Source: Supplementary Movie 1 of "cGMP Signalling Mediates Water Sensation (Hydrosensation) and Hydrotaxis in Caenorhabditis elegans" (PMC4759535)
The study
The authors ask whether the nematode Caenorhabditis elegans can sense the water content of the agar it crawls on, and which genes and sensory neurons are involved, using behavioural assays, mutants, optogenetics and calcium imaging.

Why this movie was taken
It is an example of the 'dry drop' test on one adult wild-type worm (strain N2, as printed in the frames). A micro drop (a few hundred nanolitres) of ultrapure water is delivered from a glass micropipette in front of a worm moving forward and is absorbed into the agar, so the worm can meet a locally moistened spot. A yellow circle is said to mark that spot; it is not present in the first and last frames. Companion movies show an unabsorbed water drop and drops of phosphate-buffered saline. Single grey-scale view through a stereomicroscope, with no fluorescent marker. Frame interval, scale and exact plate type (plain 2% agar or NGM) are not stated. The file was matched by its caption and file order.

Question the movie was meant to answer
How does the worm move before and after its nose reaches the moistened spot?

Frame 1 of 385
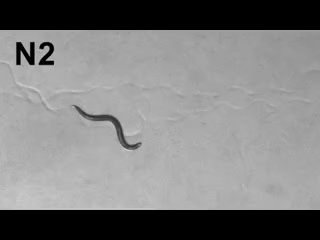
This adult worm is crawling, or poised to crawl, on its side by dorsoventral bending. Its body holds about one and a half smooth bends, the posture of normal undulation, with no tight coil or deep omega turn. The finely tapered end is probably the tail, and the blunter, paler-tipped end the head, so forward travel would carry it toward the open agar on that side. One frame cannot confirm direction.

In C. elegans generally, B-type motor neurons drive forward waves and A-type drive backward ones, with command interneurons such as AVB and AVA biasing the choice. A thin water film presses the worm onto the gel, giving it the grip to turn bends into thrust. The shallow sinuous grooves record earlier crawling, though not necessarily all by this animal.

The nose carries ciliated sensory endings, including the amphids, so it samples new ground first. The test asks whether reaching absorbed water there changes the choice between advancing, pausing, reversing and turning. Pure water could also locally alter salt, osmolarity, temperature or gel softness, so a response alone would not prove moisture sensing.

No marked spot is present yet, so this is the baseline posture before the encounter.

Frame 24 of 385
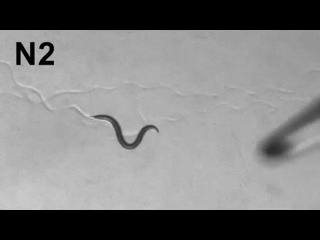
The worm is crawling forward, which confirms the earlier guess: the blunter end leads as the head, and the tapered tail trails, leaving a fresh groove in the agar. It advances by roughly a quarter of its body length. The head first bends sharply to one side, then swings back so the nose curls the other way, starting the next half-wave. The older bends stay almost fixed on the agar while the body slides through them, so the wave travels tailward about as fast as the worm advances, with little slip.

In other work, head motor circuits start each bend, and B-type motor neurons pass it backward, partly by sensing the bend of the segment in front. That is probably happening here.

The micropipette has come in ahead of the worm, still well clear of the nose and out of focus, probably above the agar. No water delivery is visible. The worm neither pauses nor reverses as it arrives, so this remains baseline forward crawling.

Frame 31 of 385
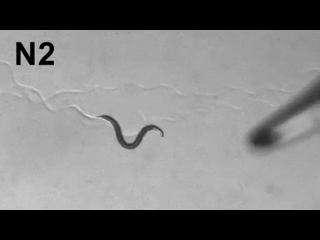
The worm keeps crawling forward at about its earlier pace, advancing by a small fraction of a body length, and shows no sign yet of responding to anything ahead. The tail slides along the groove already cut, while the mid-body trough and the crest behind the head hold their places on the agar, so thrust still comes with little slip.

The nose moves more freely than the body. It first opens out from its curl and reaches forward, then the tip hooks again toward the same side, deepening the new half-wave. This small, quick flexing looks like foraging movement superimposed on the slower crawling wave. In other work, head motor neurons such as RMD and SMD drive the separately innervated head muscles, letting the sensory tip sweep a wider strip of agar; that is probably happening here.

The micropipette edges nearer but remains out of focus, with no water visibly delivered, so this is still baseline behaviour.

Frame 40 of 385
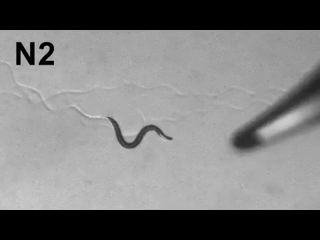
The worm is ending one head bend and starting the opposite one as it crawls forward, the step that feeds each new half-wave into the body. The hooked nose first opens out, then swings across until it points along the line of travel with a slight opposite curve. The neck crest behind it and the mid-body trough stay nearly fixed on the agar while the tail is drawn about a tenth of a body length or slightly less along its groove. This suggests that the hook I read mainly as foraging was at least partly the front of an ordinary locomotor half-wave.

Underneath, activity in the head circuit is probably switching between dorsal and ventral muscles, perhaps helped by feedback from the bend itself, as other work on SMD neurons suggests [PMC6010301].

The pipette tip moves closer and its wall sharpens slightly, so it is probably being lowered, but no water is visible on the agar. The nose is still over half a body length away, and forward crawling continues without reversal.

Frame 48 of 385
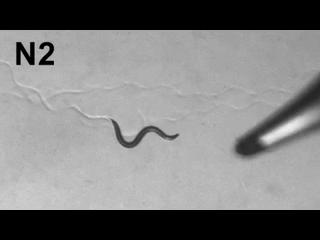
The worm is building the next half-wave: the slight opposite curve at the nose has deepened into a clear bend, with the tip lifting away and a new shallow trough forming just behind it. The older neck crest and mid-body trough hold their places on the agar while the tail slides roughly a twentieth of a body length along its groove, so forward crawling continues with little slip. This supports the earlier reading that the head swing was a locomotor bend and not just foraging.

The head muscles on the inner side of this curve are probably contracting while the opposite side relaxes. In other work, inhibitory D-type motor neurons help relax the opposite side farther back along the body.

The nose bends away from the pipette's side, but the alternating wave predicts this, so it is not evidence of avoidance. The pipette comes closer to focus, probably still descending, with no water visible on the agar. The worm remains in its baseline state.

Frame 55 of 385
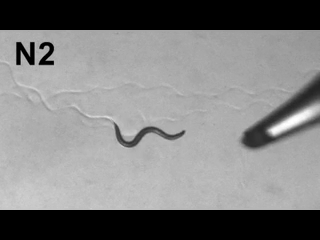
The worm adds to the half-wave already under way while its nose makes a quicker flex on top of it. The tip first opens out and reaches forward, then hooks back to the same side, while the shallow trough behind it lengthens and stays almost fixed on the agar. The tail slips only about a twentieth of a body length along its groove, so forward crawling goes on at a similar slow pace.

The nose flexes and recovers without the neck curve reversing, so tip and neck are partly independent. This brings back foraging as a component alongside the locomotor bend I favoured in the last two notes. In other work, RMD neurons contribute to fast head movements and SMD neurons to slower, larger bends; a similar layering is probable here.

The pipette sharpens further and shifts toward the worm's line of travel, keeping about 0.6 body length from the nose. No delivered water is visible, and the worm does not reverse, so this is still baseline.

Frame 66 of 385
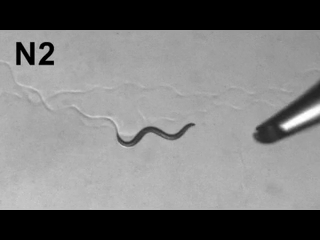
The worm completes one head half-wave and starts the opposite one, keeping the crawling rhythm going. Its nose first extends along the rising arm of the anterior trough. The tip then flattens over toward the line of travel, the first sign of a new bend like the crest behind it. The two troughs and the crest between them barely shift on the agar as the tail slides around the rear bend by about a tenth of a body length, so grip remains good.

The nose makes one smooth swing with no added flick, so this looks more locomotor than foraging. The head circuit is probably switching muscle drive between dorsal and ventral sides. Similar reversals of head bending came roughly 25 frames apart, suggesting a steady oscillation.

The pipette draws back slightly as its rim sharpens, leaving the nose about 0.6 body length away despite the worm's advance. No water is visible on the agar, and the worm neither pauses nor reverses, so this is still baseline.

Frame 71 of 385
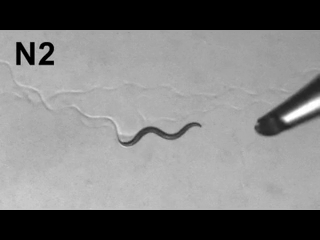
The worm carries the head reversal begun in the last note through to a real bend, so forward undulation continues. Its nose first extends and flattens along the line of travel, then the tip dips to the other side, leaving a small new crest just behind it. This crest forms about half a body length, measured along the worm, ahead of the previous one, while the older crest and trough hold their places on the agar and the tail slides less than a tenth of a body length.

That regular spacing supports the steady oscillation suggested earlier. Head muscles on the newly inner side are probably shortening as the opposite side relaxes, and B-type motor neurons farther back probably inherit the bend as the body slides into it.

The dip follows the expected alternation, so it is not evidence of attraction to the pipette, which stays just under 0.6 body length from the nose. No water is visible on the agar, and the worm neither pauses nor reverses: still baseline.

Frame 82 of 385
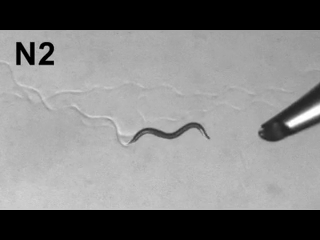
The worm turns the small head dip of the last note into a full half-wave, while the oldest bend runs off its tail, so it keeps roughly the same number of bends as it crawls forward. The nose first curls more tightly toward the inner side of the new crest, then opens out and reaches down a steep, nearly straight descending arm. The neck slides into that crest, which stays where the head made it. The tail slips about an eighth of a body length around the rear trough and almost leaves it, exposing it as an empty groove.

This supports the view that each head bend sets the path for the body behind. The inner head muscles probably shortened during the curl, then eased as the nose straightened, perhaps ahead of the next reversal of drive.

The steep head swing still fits ordinary alternation. The nose is now just over half a body length from the pipette, with no water visible on the agar and no pause or reversal: still baseline.

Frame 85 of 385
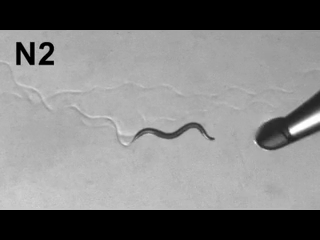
The test stimulus now seems to be arriving: water bulges beyond the pipette rim as a rounded, dark-edged drop, probably hanging just above the agar, since it still keeps the shape of a bead on the glass and has not wetted the gel. It appears abruptly, between one frame and the next. It is still a free drop, so the absorbed "dry drop" condition has not begun.

The worm keeps crawling forward, its tail sliding a few hundredths of a body length along the groove while the crests and trough hold their places. Its nose leaves the steep descending arm and levels out along the line of travel, a slight opposite curve forming behind it. The head circuit is probably switching muscle drive, the reversal anticipated in the last note.

The switch coincides with the drop, but it comes about 20 frames after the last one, within the existing rhythm. With the nose still over 0.4 body length from the water, it is weak evidence for sensing, though humidity or vibration cues cannot be excluded.

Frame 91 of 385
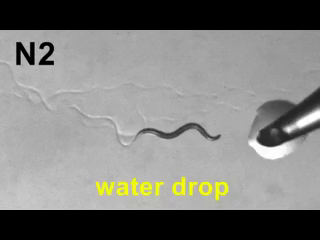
The worm keeps crawling forward as the water reaches the agar ahead of it, so delivery alone has not visibly interrupted its locomotion. Its nose turns from level into a curl toward the side opposite the last head bend, forming a new trough behind the tip. The older crests and trough hold their places while the tail slides about a twentieth of a body length along its groove. The curl was already developing before the water spread, so it completes the switch in head muscle drive inferred in the last note and is probably not a reaction to contact.

The water hangs from the glass until the last moment, then abruptly spreads into a broad pool on the gel. It is still free surface water, so the absorbed-spot test has not begun. It has probably started to soak in and dilute solutes locally, but the nose remains about 0.3 body length from its edge, and any vapour or vibration cue has not caused a pause or reversal.

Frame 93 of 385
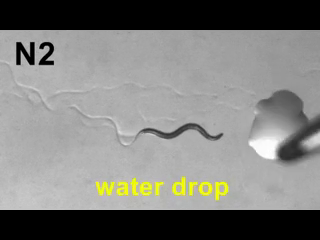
The worm keeps crawling forward while the pipette lifts off and leaves the water on the agar, so neither the release nor any vibration it caused visibly stops or reverses it. The nose extends by a few hundredths of a body length along the rising arm of its newest trough, and the tail is drawn forward by a similar small amount while the crests hold their places. The head muscles are probably just continuing the half-wave already under way, since the bend neither deepens sharply nor switches side.

The water is now a free-standing pool with a lobed outline. Its far side has spread unevenly, perhaps because the gel surface wets unevenly, but the edge facing the worm stays put. That leaves about a quarter of a body length of untouched agar ahead of the nose. The pool still bulges and refracts light, so little of it can have been absorbed, and the dry-drop encounter has yet to begin.

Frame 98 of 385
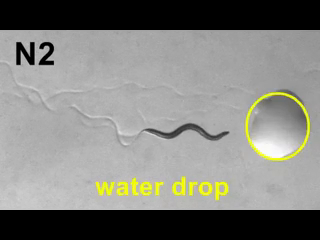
The worm keeps crawling forward toward the water, and neither the pipette's departure nor the nearby pool visibly slows or reverses it. Its nose advances by about 0.06 body length up the rising arm of the newest trough, and the tail follows by about the same amount, while the crest and troughs stay nearly fixed on the agar. The tip then begins to level toward the line of travel, a small change that resembles the start of earlier head reversals. Drive in the head muscles is probably easing on the inner side of the bend, ahead of the next alternation.

The pool keeps its lobed outline, so its edge is probably pinned on the gel while water soaks in beneath. It still refracts light strongly, so the newly drawn circle marks the spot before absorption is complete. The nose is less than 0.2 body length from that boundary and still on untouched agar. Humid air may already reach it, but no response is visible.

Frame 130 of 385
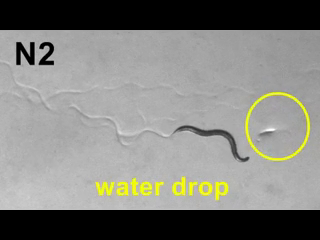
The moistened spot is now ready: the gel takes up the free water, whose edge holds near the circle for about ten frames, then shrinks inward until the bulging drop is gone by about frame 121. A small fixed glint remains, perhaps a dent or swelling in the agar. Most of the loss is probably absorption, which would locally dilute solutes and swell the gel.

The worm keeps moving forward, its tail advancing about a third of a body length at close to the baseline pace. The head first swings almost at right angles to travel, alongside the drop, then hooks back toward the spot, so two successive half-waves form. The head circuit is probably still alternating drive on schedule. During the first swing the newest trough flattens by about a twentieth of a body length, so that part of the body probably slips sideways over the agar, but the animal does not stop or clearly slow.

That deep swing could include steering away from humid air, but an earlier baseline swing was similarly steep. The nose remains about 0.1 body length outside the circle, so no encounter or reversal has occurred.

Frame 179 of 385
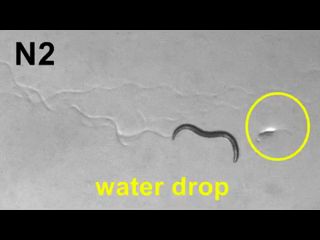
The worm reverses for the first time in this movie, soon after its nose reaches the moistened spot. It first keeps crawling forward until the nose reaches the circle near frame 140 and passes just inside, then nearly stalls, with little further advance of nose or tail. From about frame 157, some 15 to 20 frames after reaching the line, it backs out, slowly at first and faster later. By the end the body has backed up by about a sixth of its length. The nose unbends out of its last trough as it withdraws, moving about a quarter of a body length, and lies outside the circle.

The tail now leads and curls more sharply than the old groove, leaving its line. This suggests actively generated backward bending rather than passive recoil. Sensory endings in the nose probably shifted command activity from AVB toward AVA, recruiting A-type motor neurons, as in other studied reversals.

The timing links the reversal to the spot. In the companion movie, a worm whose nose crossed a spot moistened with buffered saline kept crawling forward, which makes touch or wet gel alone a weaker explanation here. Lower solute concentration, softer gel or a spontaneous reversal remain possible. The circle is only an approximate boundary, so the response delay is uncertain.

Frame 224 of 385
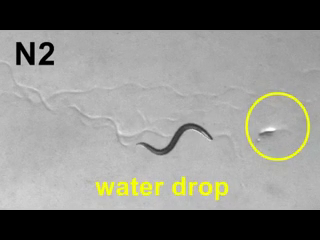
The worm resumes backing away after a pause, so its retreat comes in two bouts. At first the mid-body and tail hold still while the nose hooks sharply, then opens out. Bending at the head is therefore briefly uncoupled from travel. The worm then reverses again, slowly at first and soon faster, withdrawing by roughly half a body length.

The tail leads, curling into a deep new trough beside the old forward groove, and this bend passes headward relative to the body as the worm slides back. The nose mostly retraces its own path, leaving an empty groove. A-type motor neurons are probably driving this backward wave under AVA. In other work, RIM neurons release tyramine that suppresses head oscillations during reversal, which could explain why the nose moves less freely now.

The second bout begins with the nose outside the circle. It may reflect a persistent reversal state or renewed sensory input, since moisture could extend beyond the marked edge. No omega turn has followed yet.

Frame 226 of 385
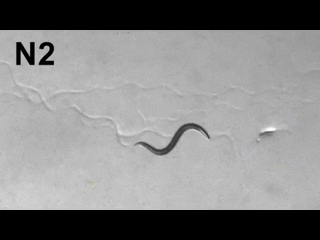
The worm is still backing away from the moistened spot, continuing the second reversal bout with no sign yet of a pause, a return to forward crawling or an omega turn. The tail pushes a few hundredths of a body length onto fresh agar and the nose withdraws by a similar amount along its old path. The mid-body trough and the crest behind the head hold their places, so the backward thrust has good grip. The tail tip also begins to dip to the opposite side, probably starting the next backward half-wave, with A-type motor neurons still driving the posterior muscles.

The nose is now roughly 0.4 body length from where the circle's near edge lay, so continued contact with that area cannot be sustaining the retreat, though moisture may have spread farther. A persistent AVA-biased command state is a plausible explanation. The circle's removal is only an annotation change and does not show that the agar has dried.

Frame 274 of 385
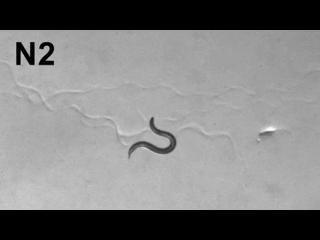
The worm ends its retreat and makes a deep, omega-like turn, which redirects it away from the moistened spot. It first backs up by about another third of a body length, its tail sweeping into a steep bend to one side while the nose retraces its groove. Before the backing has fully stopped, the head curls rapidly inward, extending the bend of the mid-body trough into a near-hairpin, so the turn begins during the last part of the retreat. From there the tail is drawn back along its new path while the nose opens out and bends the other way, so forward crawling has resumed. The nose never touches the body, so this is less than a closed omega turn.

The command circuit has probably switched from AVA back to AVB. In other work, omega turns are usually ventral and involve SMD and RIV neurons, with tyramine from RIM helping couple reversal to turning, and they follow long reversals more often than short ones [PMC3614513]. This worm's ventral side cannot be identified here. The full sequence fits avoidance, but the final heading is still unsettled, and the triggering cue is still not isolated.

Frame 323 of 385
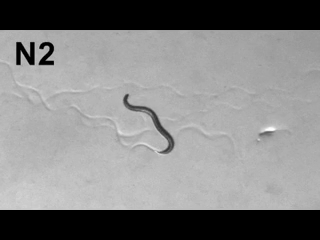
The worm crawls forward again and leaves the moistened area behind, settling the heading left open in the last note. The deep turn-bend stays almost fixed on the agar while the body threads through it, and the tail follows by roughly 0.4 body length, leaving a fresh groove. The bend made during the turn therefore becomes the path that redirects the whole animal, by well over 90 degrees from its original approach.

The nose reaches forward, hooks to one side to start a new half-wave, levels out, then hooks the other way. These head reversals come about 25 frames apart, so the ordinary rhythm has returned without another reversal, although the advance is still about a quarter slower than at baseline, perhaps because the body is being drawn through so tight a bend. AVB and B-type motor neurons probably dominate again, with the head circuit alternating dorsal and ventral drive.

The nose now lies about one and a half body lengths from the glint at the spot. This completes a pattern consistent with avoidance, but one trial cannot exclude a spontaneous reversal and turn or identify the cue.

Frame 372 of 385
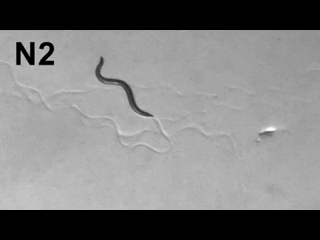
The worm sustains its forward escape, and its whole body has now cleared the turn. The tail slides out of the deep turn-bend and leaves it as an empty groove, advancing a little over half a body length at a fairly even pace. This is quicker overall than in the last interval and similar to or slightly above the baseline pace. The bends farther forward hold nearly fixed on the agar, so grip remains good.

The nose straightens, bends to one side to form a new crest, then hooks back the other way. These reversals are again about 25 frames apart, so encounter, retreat and turn have left no lasting change in the rhythm. A stable AVB-biased forward state, with B-type motor neurons passing each bend tailward, is probable.

The worm crosses an old groove without pausing or reversing, so this ridge at least does not trigger a retreat. Its nose is now nearly two body lengths from the spot. The displacement fits avoidance, although the cue remains unidentified.

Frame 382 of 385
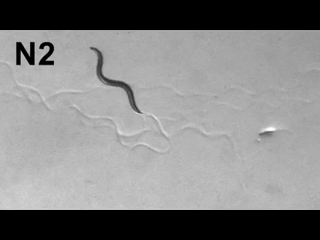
The worm keeps crawling forward away from the moistened spot, and its head begins another half-wave. The nose first reaches forward out of its last bend, then swings across and hooks to the opposite side, leaving a shallow new crest behind the tip. The bends behind hold nearly fixed on the agar while the tail slips about an eighth of a body length around the rear trough, leaving fresh groove behind it. That matches the pace of the last interval and shows good grip.

The head circuit has probably just switched drive between dorsal and ventral muscles, with AVB and B-type motor neurons sustaining forward travel.

The nose is now slightly over two body lengths from the spot, with no further reversal or deep turn. Over the movie, the worm advanced steadily until its nose entered the marked area, stalled, backed away in two bouts, turned deeply and left. This is consistent with avoidance, but this single trial cannot separate wetness from dilution, gel softening or a spontaneous reversal.

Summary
This worm crawls by alternating dorsal and ventral bends, each begun at the head and kept nearly fixed on the agar as the body slides through. In other work, B-type motor neurons under AVB drive forward waves and A-type under AVA drive backward ones; no neural activity is visible here. Through frames 1–82 it crawled steadily forward, about 0.01 body length per frame, reversing its head bend about every 20–25 frames. Water emerged near frame 85, spread on the agar by frame 91, and had lost its bulge by about frame 121, without stopping the worm. The nose reached the marked spot near frame 140, progress nearly stalled, and the worm began backing near frame 157. It paused at about frames 179–190, then backed again until about frame 249, retreating nearly one body length in all. A deep, incompletely closed, omega-like turn, begun as the backing ended, redirected it by roughly 130 degrees. It then crawled away without another reversal, reaching about two body lengths from the spot at frame 382.

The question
The movie answers the descriptive question clearly, but its cause only partly. Before contact, the worm moves forward without reversing, even as water is delivered ahead (frames 1–140). Once its nose is just inside the circle, it nearly stalls, backs out (157–179), retreats again after a pause (190–249), turns deeply (by 274) and leaves on a new heading (323–382). This fits avoidance of the moistened spot, and the reversal–turn–forward sequence resembles that described for other aversive cues such as acid [PMC4653917]. The exact response delay is uncertain because the circle only approximates the wet boundary. In the companion movies, a worm crossing a saline-moistened spot and one entering a free saline drop both kept crawling forward, while one entering a free water drop crawled on at first, then backed up and turned. That makes touch or wet gel alone less likely causes, but with one animal per condition it cannot exclude a spontaneous reversal, and pure water also differs from saline in dissolved salt, so wetness and dilution are not separated.

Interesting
1. The worm retreats in two bouts, and its nose hooks and opens while the mid-body and tail stay nearly still (179–198). The second began outside the circle, suggesting a persistent reversal state or moisture beyond the mark. Confidence is high in the pattern, low in the cause. Image AVA and RIM while mapping moisture, and test tyramine-deficient *tdc-1* mutants, which make short reversals and fail to suppress head movements in the touch response [PMC3614513].

2. During retreat the nose mostly retraces its groove, but the tail cuts a new, deeper path. The tail may generate backward bends actively while the front follows the body's path. Confidence is moderate. Track curvature while silencing A-type neurons, and repeat on unmarked agar.

3. Near the still-free drop, before apparent contact, the head swung almost at right angles to travel and the trough behind it flattened, though the crawl did not clearly slow (98–130). This could be early humidity-guided steering, but an earlier baseline swing was similarly steep. Confidence is low. Compare many approaches to water with approaches to dry pipettes or non-evaporating drops, and test humidity-sensing mutants.

